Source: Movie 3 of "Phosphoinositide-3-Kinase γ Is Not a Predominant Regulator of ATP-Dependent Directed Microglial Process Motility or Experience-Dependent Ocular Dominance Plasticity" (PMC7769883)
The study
The authors use drugs and knock-out mice to ask which signals inside microglia, the brain's resident immune cells, act downstream of the ATP/ADP receptor P2Y12. They image microglia in mouse brain slices and in living mice.

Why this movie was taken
It belongs to the slice experiments in which ATP is released at one spot from a glass micropipette (1 mM ATP plus a rhodamine dye; one 100 ms pressure pulse just after an initial image). Microglia express EGFP (green, Cx3cr1-EGFP mice) in acute slices of cortex. The labels name a control (0.1% DMSO vehicle) and a slice in 2 µM elinogrel, a P2Y12 inhibitor given before and during imaging. The two conditions appear to be shown one after the other, each with its own clock, but this is inferred from the first and last frames. Images are two-photon projections through about 20 µm of tissue, one every 2 min; the clock runs from 00:00 to 28:00, apparently in minutes. Scale bar 20 µm.

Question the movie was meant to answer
What do microglia and their processes do after local ATP release, and is it the same or different when P2Y12 is inhibited?

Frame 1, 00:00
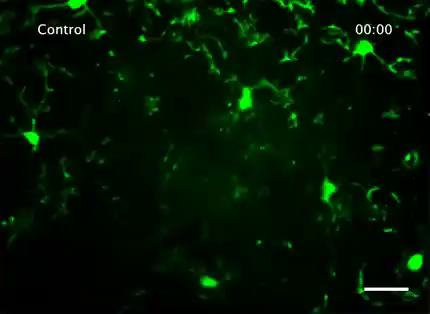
Microglia in this cortical slice have not yet answered the ATP, each holding its own patch of tissue. They express EGFP from the Cx3cr1 locus, so both cell bodies and arbors are labelled, while the neurons, astrocytes and vessels around them are unseen. About seven compact cell bodies lie tens of micrometres apart. Several send out a few primary branches that split into fine twigs, many of which appear as broken fragments, probably because they are thin, dim or partly outside the imaged depth.

In other work, such processes continually extend and retract while the cell body stays put. ATP leaking from damaged cells is cut to ADP by surface enzymes, and ADP activates P2Y12, a Gi-coupled receptor that steers processes up the gradient (PMC4786684, PMC5783715). The experiment mimics that leak with a brief ATP puff; elinogrel then tests whether the response needs that receptor.

A faint, smooth glow several tens of micrometres wide fills the tissue between the central cells, too diffuse to be processes. It is probably pipette dye bleeding into the EGFP signal; in another control slice of this study such a glow is absent at first and comes only about when ATP is puffed. The ATP may therefore already be out, although the protocol places the puff after this image. Sparse process fragments there and branches around it share no target. The pipette tip is not evident, and a single frame cannot show surveillance motion.

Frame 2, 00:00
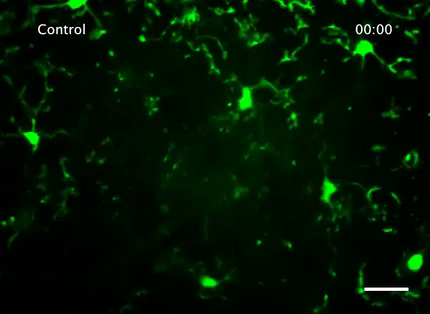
The microglia have not moved: the clock still reads 00:00, and every cell body and main branch sits where it was. This is the same moment, so nothing here can be read as a response to ATP or as surveillance motion. Extra twigs appear only because the picture is less compressed, not because processes have grown.

The clearer view does refine the starting state. The microglion beside the sparse central tissue, on its right, sends a thin process upward, and the lower cell, which looked almost bare, carries short fine branches. Some of the fragmentation noted earlier was therefore a compression effect. Faint twigs also reach into the central tissue, which is thinly covered rather than empty.

The soft glow over that tissue stays smooth while the twigs sharpen, which favours dye over a mesh of unresolved processes. If it marks the puff, neighbouring microglia already have processes within reach of the released purines. Their tips still share no common target, as expected because process growth takes minutes.

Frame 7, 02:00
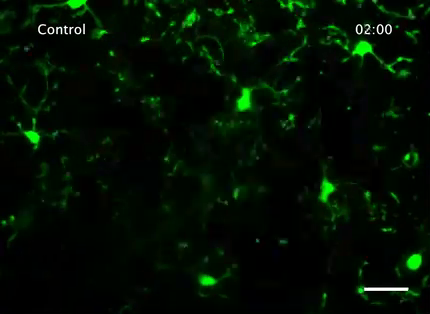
The microglia have met the ATP by now, because the soft glow over the central tissue has largely cleared, as dye would by diffusing away, but their response is still confined to fine processes and has no clear direction. If the glow was dye from the puff, the free ATP has probably spread and begun to be broken down too, so the cells must be working from a brief exposure or from what lingers.

Every cell body stays in place to within about a micrometre, and the main branches keep their layout. The twigs in the central tissue have changed: a short sideways-running fragment below the upper central cell is no longer distinct, and faint, more vertical strands lie there instead. These may be the first tips steering or retracting, ordinary surveillance, or fine structure uncovered as the glow cleared. Fresh compression has also broken up thin structures, so loss of faint twigs cannot be counted as withdrawal.

If ADP is now acting on P2Y12, the actin-driven extension that follows has not yet become a shared advance. No ring of tips marks the release site.

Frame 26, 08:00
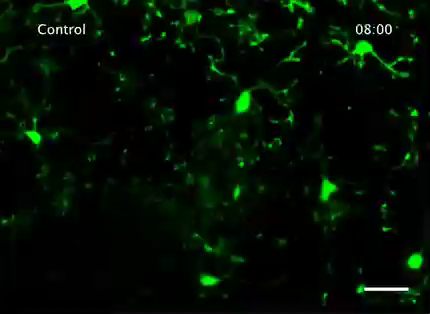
The microglia are now answering the ATP with their processes, which are beginning to converge on the tissue between the upper central and lower cells. From 04:00 onward, bright bulbous tips accumulate below the upper central cell and along both sides of this tissue. The lower cell's side facing it gains stronger fragments 10-20 µm above the soma. Several microglia are probably contributing, although gaps in the branches hide which cell owns each tip. The release site probably lies in this region, but the tips do not yet form a closed ring.

Cell bodies remain in place; the upper central one only changes outline slightly. This is therefore process chemotaxis rather than cell migration. ADP made from the ATP probably activates P2Y12, whose Gi signalling biases actin assembly toward the source; this vehicle slice alone cannot prove that.

Distant arbors are largely retained. The left cell's looped branches dim only with a late compression refresh, so withdrawal cannot be claimed.

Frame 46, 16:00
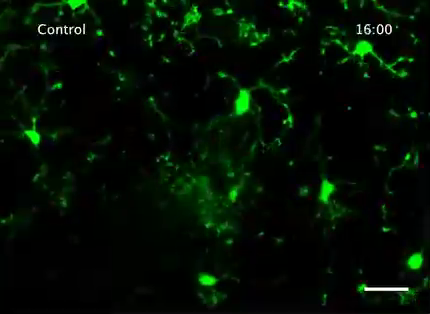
The microglia are closing in on a shared target, and their process tips now crowd into a patch roughly midway between the upper central and lower cells. The group of tips facing the lower cell has moved about 10 µm away from that soma toward the patch since 08:00, a little over 1 µm/min, a pace that fits actin-driven extension. Tips also thicken on the left flank, and faint strands from the upper central cell run down toward the patch. The far end of that cell's curved right branch also hooks in toward the centre. The haze in the patch is probably many unresolved fine processes. The lower-left side stays sparse, so the ring is incomplete.

The upper central cell meanwhile shortens its upper-left process, which points away from the target, by about 6 µm between 12:00 and 16:00, and a thin side branch of that process curves downward. It may be reallocating membrane and cytoskeleton to the responding side. Retraction is not universal: the far right cell keeps its arbor.

Somata hold position. Advance long after the 100 ms puff suggests lingering purines or sustained downstream signalling; relay by further ATP release is possible but untested here.

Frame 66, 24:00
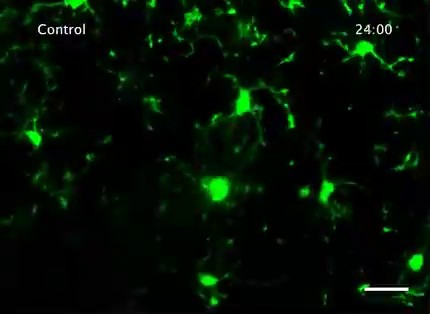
The microglia have completed their convergence, packing process tips from several directions into one dense ball about 12 µm across. The loose patch condenses by 20:00 into an irregular cluster about 19 µm long with a dimmer interior, which then fills in by 22:00. The tips on the lower cell's side advance at roughly 1.5-2.5 µm/min, faster than before, and leave sparser tissue behind them. From 22:00 to 24:00 the ball barely changes, so inward travel has probably ended at the release site, where crowded tips have no further gradient to climb.

The ball is not an arriving cell: no soma travels there, and the neighbouring cell bodies hold position. Its brightness probably comes from gathered EGFP-filled membrane and cytoplasm, since new expression would be too slow. Thin strands still run from the upper central cell toward the ball, while that cell loses the hooked far end of its curved right branch by 18:00.

Not all growth joins the ball. The right-hand cell builds a bright bulb about 10 µm from its soma on the side facing the target, but it stays there, and the lower cell gains a small bulb on its far side by 18:00. Distant cells largely keep their arbors.

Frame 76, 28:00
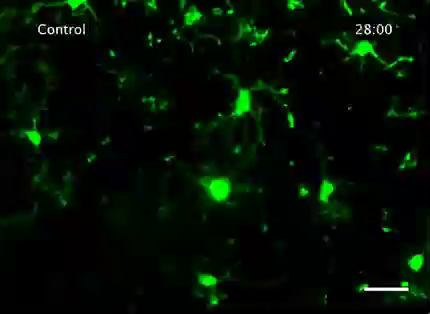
The microglia now hold their gathered processes at the target rather than advancing or dispersing. The ball of tips stays about 12 µm across and in the same place through 28:00, extending the plateau that began near 22:00. This supports arrival at the release site. The tips may be kept there by leftover purines or by adhesion among themselves, but the movie cannot separate these.

Small movements continue elsewhere. The end of the upper central cell's curved right branch is splayed at 26:00 and slender again at 28:00, without net withdrawal, and a fragment to that cell's left changes from a hook into separate spots. Both probably reflect ordinary process remodelling. Strands toward the ball look fainter at 28:00, but compression worsens there, so retraction cannot be claimed.

Somata still hold position. With the receptor uninhibited, the vehicle slice ends its run with local process convergence and no cell migration, the benchmark for elinogrel.

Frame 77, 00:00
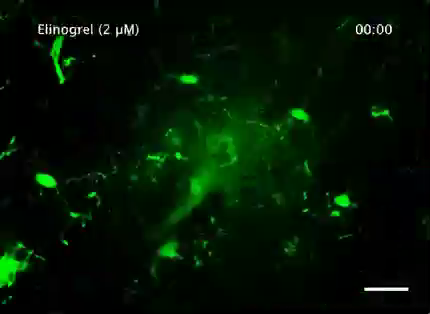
The microglia are now those of a different slice, bathed in elinogrel, with the clock back at 00:00, so none of the differences from the vehicle slice are movements or drug responses. About six compact cell bodies lie around a central region, with short fragments of fine processes between them. Their arbors look sparse, but without a pre-drug image this could be slice variation or depth rather than P2Y12 block. In other work, blocking P2Y12 stops directed responses but spares resting surveillance (PMC5783715), although one slice study saw processes shorten under another blocker (PMC5380357).

The central tissue carries a diffuse glow, with a blurred streak running into it from the lower left and a faint curled outline inside. The smooth glow is probably not a gathering of tips but pipette dye from the ATP puff. The vehicle slice carried a fainter, broader glow at the same clock time, so both recordings probably begin at about the moment of release. If the streak is the pipette, its inner end marks the likely release site. Nearby processes point in mixed directions, so they share no target yet. The test is whether they converge there, as the vehicle microglia did by 22:00.

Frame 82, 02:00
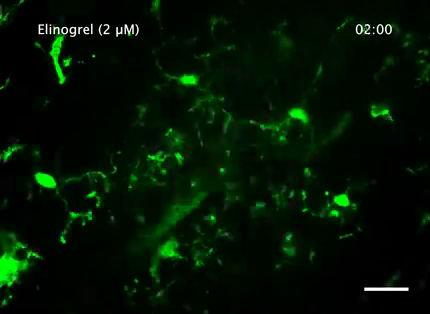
Dye-like signal, and so probably the ATP carried with it, has largely cleared from the centre of this slice, while the elinogrel-treated microglia have not yet mounted a shared response. The central glow falls to about a third by 02:00, leaving a fainter, blunt-ended shaft that is probably the pipette, with the release site near or just beyond its inner end. The vehicle slice lost its glow over the same interval, so both slices probably received their puff at about 00:00. Neither 00:00 image can then be taken as a purine-free baseline, and the brighter glow here does not by itself show a leak.

The curled structure also vanishes. It was probably dye outlining an unlabelled cell, perhaps a neuron, rather than a microglial strand.

Microglial somata and main branches hold position. The upper right cell keeps its inward process, and a nearby strand may reach a few micrometres farther inward, but compression makes this uncertain. The vehicle slice also showed no convergence at 02:00, so P2Y12 block cannot be judged yet.

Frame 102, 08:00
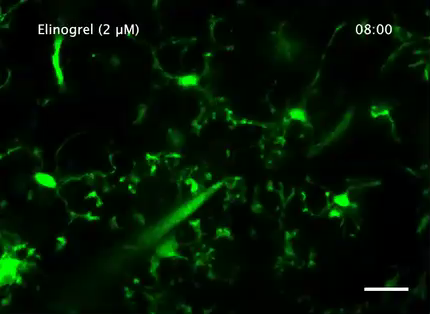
The elinogrel-treated microglia remain motile, but by 08:00 they show at most a patchy response, not the shared advance under way in the vehicle slice. A thick, bulbous process ending becomes distinct beside the pipette shaft by 04:00, although glow at first and poor image quality at 02:00 may have hidden it; it enlarges by 08:00, with more fragments to its left. It lies about 16 µm from the pipette's narrow end. A few fine curled tips also lie just beyond that end. Across the release site, the beaded process between the two upper cells stays nearly 30 µm away, and faint strands below the upper central cell are lost by 04:00. Somata hold position.

If P2Y12 is blocked, actin assembly probably continues without strong steering toward ADP. Residual P2Y12 activity, other purine receptors or ordinary surveillance could explain the nearby tips. Outward-pointing branches become clearer at 08:00, but better image quality prevents calling this growth.

The now sharper pipette reaches about 9 µm or more beyond the blunt end noted earlier, placing the likely release site farther inward.

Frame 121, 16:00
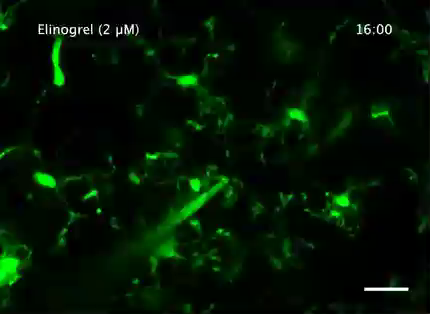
The elinogrel-treated microglia keep remodelling, but only tips already close to the pipette seem to respond. Fine curled tips just beyond its narrow end shift about 5 µm inward by 14:00 and hug that end. The bulbous ending beside the shaft sprouts looping filaments at 10:00, then compacts by 16:00 without travelling; a thin strand links this group to the pipette end. The vehicle microglia had by now crowded tips into a patch.

Farther out, movement lacks a common direction. The beaded process between the two upper cells disconnects between 12:00 and 14:00, leaving a thicker stub near the right-hand one, so it probably retracted. The left cell's lower branch gains a strand pointing away from the pipette. Somata stay put.

Actin remodelling therefore persists, while long-range steering looks weak, as expected if P2Y12 is blocked. The local clustering may reflect residual P2Y12 activity, other receptors or a reaction to the pipette itself. Late fading of distant branches is compression.

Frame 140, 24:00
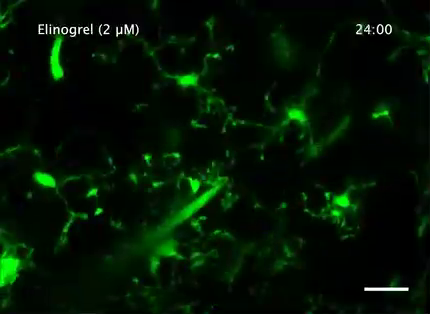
The elinogrel-treated microglia still fail to converge: by 24:00, when the vehicle slice held a dense ball of tips, only a loose fringe of fine filaments surrounds the pipette's narrow end. Those nearby processes stay active. A small bright tip beside that end at 18:00 becomes looped at 20:00, then splays into short filaments by 24:00, while the bulbous ending about 14 µm away barely moves.

Beyond this, remodelling does not favour the release site. The right-hand cell grows a fringe of short, looping processes close around its soma from about 18:00, becoming bushier without reaching toward the pipette. Fragments between it and the pipette shrink to small spots. The beaded process between the two upper cells is continuous again by 22:00, running across rather than toward the pipette, so its earlier loss was temporary, through retraction and regrowth or a shift in depth.

Somata hold position. Cells that can remodel but not concentrate their tips suggest weakened steering rather than paralysis, consistent with P2Y12 block. One slice cannot exclude differences in ATP delivery, such as dose or depth of the puff.

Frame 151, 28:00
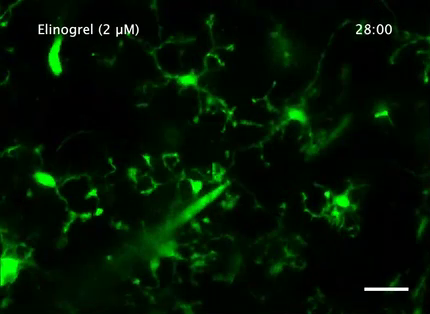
The elinogrel-treated microglia finish their run still remodelling but unconverged: one small group of filaments persists at the pipette's narrow end, with nothing like the vehicle slice's dense ball. The splayed filaments there gather into a compact tip by 26:00, then appear as an open, looped cluster roughly 8 µm across at 28:00. The bulbous ending nearby stays put, and the right-hand cell keeps its bushy fringe of short processes.

Sharper imaging at 28:00 reveals hair-thin strands linking the pipette end toward the upper right cell's inward branch and a spot to its right. I earlier treated these parts as separate from the site; a few distant processes may in fact reach it, but when they did is unclear. The apparent regrowth of other arbors is largely better image quality.

Somata hold position. Intact remodelling with little tip accumulation fits P2Y12 block weakening recruitment, perhaps leaving residual P2Y12 or other purine signalling. One slice per condition, with puffs that may differ in dose or depth, cannot establish that cause.

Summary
Microglia keep their cell bodies in place and sample tissue with actin-driven processes. From other work, surface enzymes convert released ATP to ADP, and P2Y12 on microglia steers their processes toward it (PMC5380357, PMC5783715).

Both slices carry a diffuse, dye-like glow at 00:00 that has largely cleared by 02:00, so the puff probably falls at about 00:00 in each. In the vehicle slice, processes had no shared direction at 00:00-02:00. Tips began gathering from 04:00, were converging by 08:00 and crowded into a patch by 16:00. This condensed into a cluster by 20:00 and a dense ball about 12 µm across by 22:00, which persisted to 28:00. No soma travelled there, so the ball is probably massed tips from several cells. The upper central cell shortened a process pointing away, while distant cells largely kept their arbors.

In elinogrel, microglia also remodelled without moving their somata, and the right-hand cell grew a bushy fringe of short processes. Some tips beside the pipette shifted inward by 14:00, and a small, changing cluster remained at its end through 28:00. A few thin strands may have reached the site from farther away, but no dense ball formed.

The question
The movie partly answers the question. After the ATP pulse, vehicle microglia send processes to a shared site and hold them there, without moving cell bodies; compare 00:00, 08:00 and 28:00. The elinogrel response differs: processes stay motile, but at 28:00 only a small, loose group sits at the pipette's end. This fits P2Y12 driving most directed recruitment, with basic remodelling preserved. Another movie of the study points the same way: a control slice builds a ball at the pipette tip, and a P2Y12 knock-out slice does not.

The cause is less certain from this movie alone. There is one slice per condition, the arbors differ from the start, and the glow is brighter and tighter in elinogrel, so dose or depth of the puff may differ. The vehicle pipette is not evident, so its release site is inferred from convergence.

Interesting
1. Vehicle tips on the lower cell's side advanced faster late, from a little over 1 µm/min before 16:00 to roughly 1.5-2.5 µm/min afterward, long after a 100 ms pulse and after the dye-like glow had cleared. Arriving processes or neighbouring cells may relay the signal by releasing more ATP, or crowded tips may simply pull together. Confidence is low because a group front, not individual tips, was followed. An extracellular ATP sensor, with late apyrase addition, could test this.

2. The upper central vehicle microglion shortened its upper-left process by about 6 µm between 12:00 and 16:00, while a side branch of it curved downward and strands extended toward the target. It may reallocate membrane and cytoskeleton between sides. I am moderately sure of the shortening, less of the link. Sparse labelling with membrane and actin reporters could measure both sides of one cell.

3. In elinogrel at 28:00, processes left of the pipette form open loops roughly 8-10 µm across. They may wrap unlabelled neurons or debris, or be chance overlaps in projection. Confidence is low, and compression hid earlier detail. Neuronal and dead-cell labels with single-plane imaging could distinguish these; unpuffed slices would test drug dependence.

